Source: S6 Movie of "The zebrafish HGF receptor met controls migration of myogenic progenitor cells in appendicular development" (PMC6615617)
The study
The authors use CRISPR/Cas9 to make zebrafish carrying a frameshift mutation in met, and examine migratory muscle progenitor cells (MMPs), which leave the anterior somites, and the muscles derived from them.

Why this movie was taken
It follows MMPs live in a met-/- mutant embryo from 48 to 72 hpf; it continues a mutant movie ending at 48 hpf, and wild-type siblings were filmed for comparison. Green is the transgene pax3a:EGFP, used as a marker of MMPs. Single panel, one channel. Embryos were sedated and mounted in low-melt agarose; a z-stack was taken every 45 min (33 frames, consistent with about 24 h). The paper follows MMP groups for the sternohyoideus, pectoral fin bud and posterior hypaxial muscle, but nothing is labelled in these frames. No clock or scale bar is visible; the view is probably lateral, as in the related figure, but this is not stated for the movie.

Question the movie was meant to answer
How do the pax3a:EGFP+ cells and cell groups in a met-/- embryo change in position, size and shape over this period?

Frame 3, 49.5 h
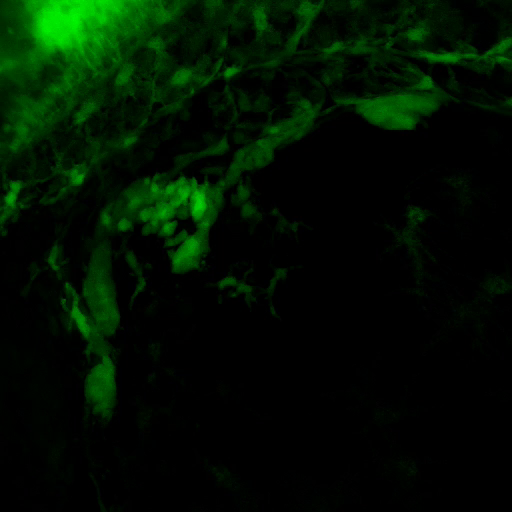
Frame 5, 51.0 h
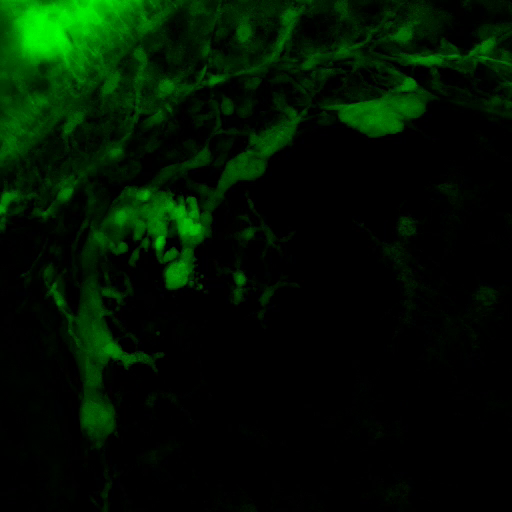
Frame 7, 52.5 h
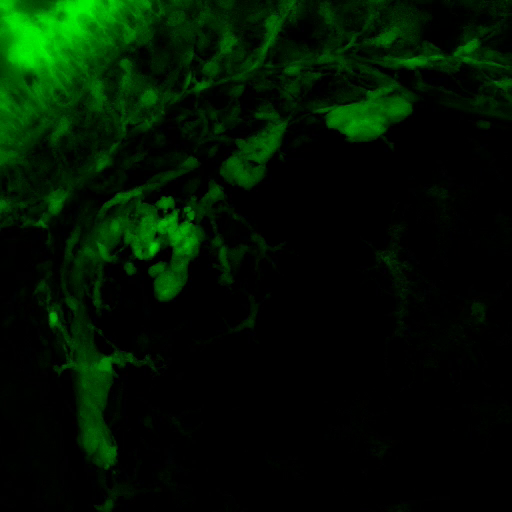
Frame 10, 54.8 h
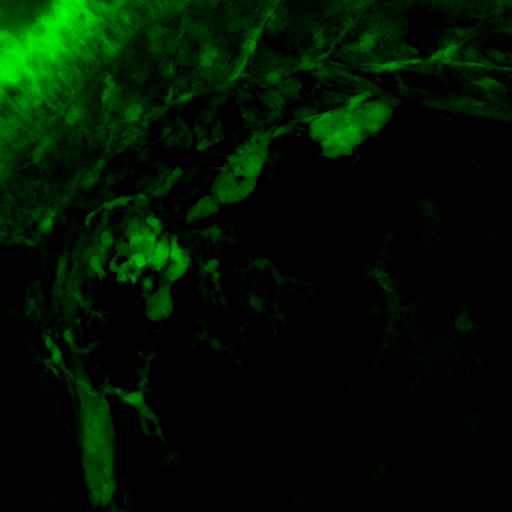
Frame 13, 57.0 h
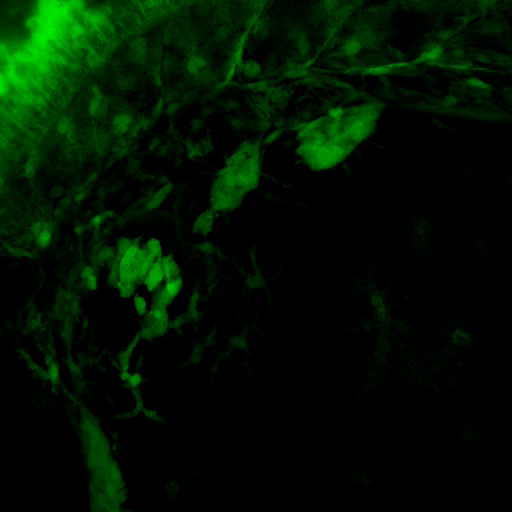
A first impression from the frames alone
Repeated brief showers of EGFP+ particles, concentrated around the fin group. Seen: small bright particles appear beside the cluster or lobe at about 48.8, 51.0, 51.8-53.2, 60.0 and 63.0 h, and each episode largely clears within a few frames. The wedge and teardrop show no comparable showers over the same hours, although their cells lie in the same field. Inference: a few cells may be fragmenting and being cleared repeatedly in the one group that does not expand, so low-level loss could add to poor recruitment. Shedding of migration fragments or blebs is an alternative. Known: Met signalling can support survival in other cell types, so death is plausible but unproven.

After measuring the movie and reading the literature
Tiny glowing specks around the mutant fin muscle
In one fish embryo lacking the Met receptor, short-lived bursts of tiny glowing specks appear beside the small group of future fin-muscle cells, but these recordings cannot show whether the specks are dying cells or shed pieces, or whether losing Met causes them.

What cannot be tested comes first. These files have one colour, 45 min steps and one sequence per genotype and period. Nothing in them can show death, identify the source cell, or assign the specks to loss of Met.

The specks themselves are real. In the met-/- movie, clusters of 3-5 pixel EGFP+ puncta lie beside the fin-muscle group in five episodes: 48.8-49.5, 51.0, 51.8-53.2, 60.0 and 63.0 h. In a fixed box, signal outside solid cells peaks at the event for the 48.8, 60.0 and 63.0 h (finger tip) sprays; 51.0 h does not stand out because the 49.5 h spray shares its box, and the test was uninformative at 53.2 h. The wedge and teardrop show no similar spray by eye, but automatic spot density is no higher at the fin group than there, so the local concentration rests on visual inspection.

How much material is involved is mixed. Three of six free sprays hold about half a small cell's signal or less; the other three are near one small cell. A ragged branched fragment precedes the 48.8 h spray at the same spot, and a process-bearing edge precedes the one clear spray in the earlier mutant movie. These favour shedding or beaded processes. Other measurements do not. Lobe signal falls 21% right after the 51.0 h spray and about half by 56.2 h, although the lobe also changes shape. Whole-group signal dips about 29% from 48.0 to 55.5 h before returning to its starting level by about 60 h. An anterior cell ringed by particles at 63.0 h loses about 40% of its signal while a cell remains there. Each could be death or shedding. The final signal level does not prove that no cell was lost, because EGFP per cell may rise.

The wild-type comparison gives no support for a genotype effect. In the 48-72 h wild-type movie, granules or a breaking cell appear in the fin cleft at about frames 4, 8 and 13-14. Compact spots per margin are 1.65 and 1.55 in mutants and 1.54 and 1.23 in wild types. Free sprays were seen only in mutant movies, but the wild-type group is brighter and more crowded.

The paper does not mention specks or test death. Met signalling is known to protect mouse myogenic cells, whose differentiation normally includes some death. What is left as new is a description: confirmed fragments of unknown origin, at modest interest.

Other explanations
(1) Myoblast death caused by loss of Met survival signalling, about 12%. For: look of apoptotic bodies, lobe and group signal falls after f5-f8, 3 of 6 sprays near a cell's signal, known anti-apoptotic Met signalling in mouse myogenic cells. Against: wild-type S4 also shows fragments, no excess of compact spots per margin, group signal recovers by f16; no death marker.
(2) Ordinary death or debris during differentiation or remodelling, independent of genotype, about 28%. For: S4 f4, f8, f13-14; myoblast differentiation is normally accompanied by some death. Against: small signal of 3 of 6 sprays.
(3) Break-up of branched pax3a:EGFP+ (probably pigment or neural crest) cells, about 12%. For: such cells are close at f1-2, f8, f16-17, S5 f27-30. Against: no branched cell is clearly seen to vanish; some puncta are brighter than those cells.
(4) Artefact or noise, about 3%. Against: multi-pixel, local, time-limited, in two movies. Row-shifted granules (S6 f6, S4 f8) suggest movement during the scan.

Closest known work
PMC6615617 (opened): same movie and mutant; small cluster from poor recruitment and low proliferation, nothing on specks or death.
PMC2528937 (opened, passages): nearest for the death idea. A partial Met agonist protects mouse myogenic cells from apoptosis; differentiation is naturally accompanied by death. Same pathway and cell type; gain of function in cultured cells and adult mouse muscle, not loss in a fish fin bud.
PMC7039684 (opened, passages): Met both protects and promotes death in mouse liver cells; no myoblasts.
PMC6004694 (abstract only): HGF/MET in migratory muscle precursors across vertebrates; migration, not death.
PMC11473597 (abstract only): vesicles on retraction fibres (migrasomes); similar look, untested here.
PMC4553390 (abstract only): clearance of dying zebrafish neurons, live; other tissue.
Left as new: only the description of brief sprays at the fin group in one met-/- sequence.

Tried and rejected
Compact-spot detectors: the first two fired widely on branched cells, the third missed sprays visible by eye, the fourth found f2, f3, f5 and S5 f30 but missed f8, f17, f21 and fired at the wedge. So 0/51 at wild-type fins is not counted as absence. Checks gave no output; a check was cut short.
Dropped after a check: the claim that the lobe is unchanged by the sprays, and the claim that most sprays are below one cell (3 of 6 clearly are).
Searches 21, 22, 23, 27, 33, 34, 37 and 39 found no report of such sprays at met-/- fin myoblasts.

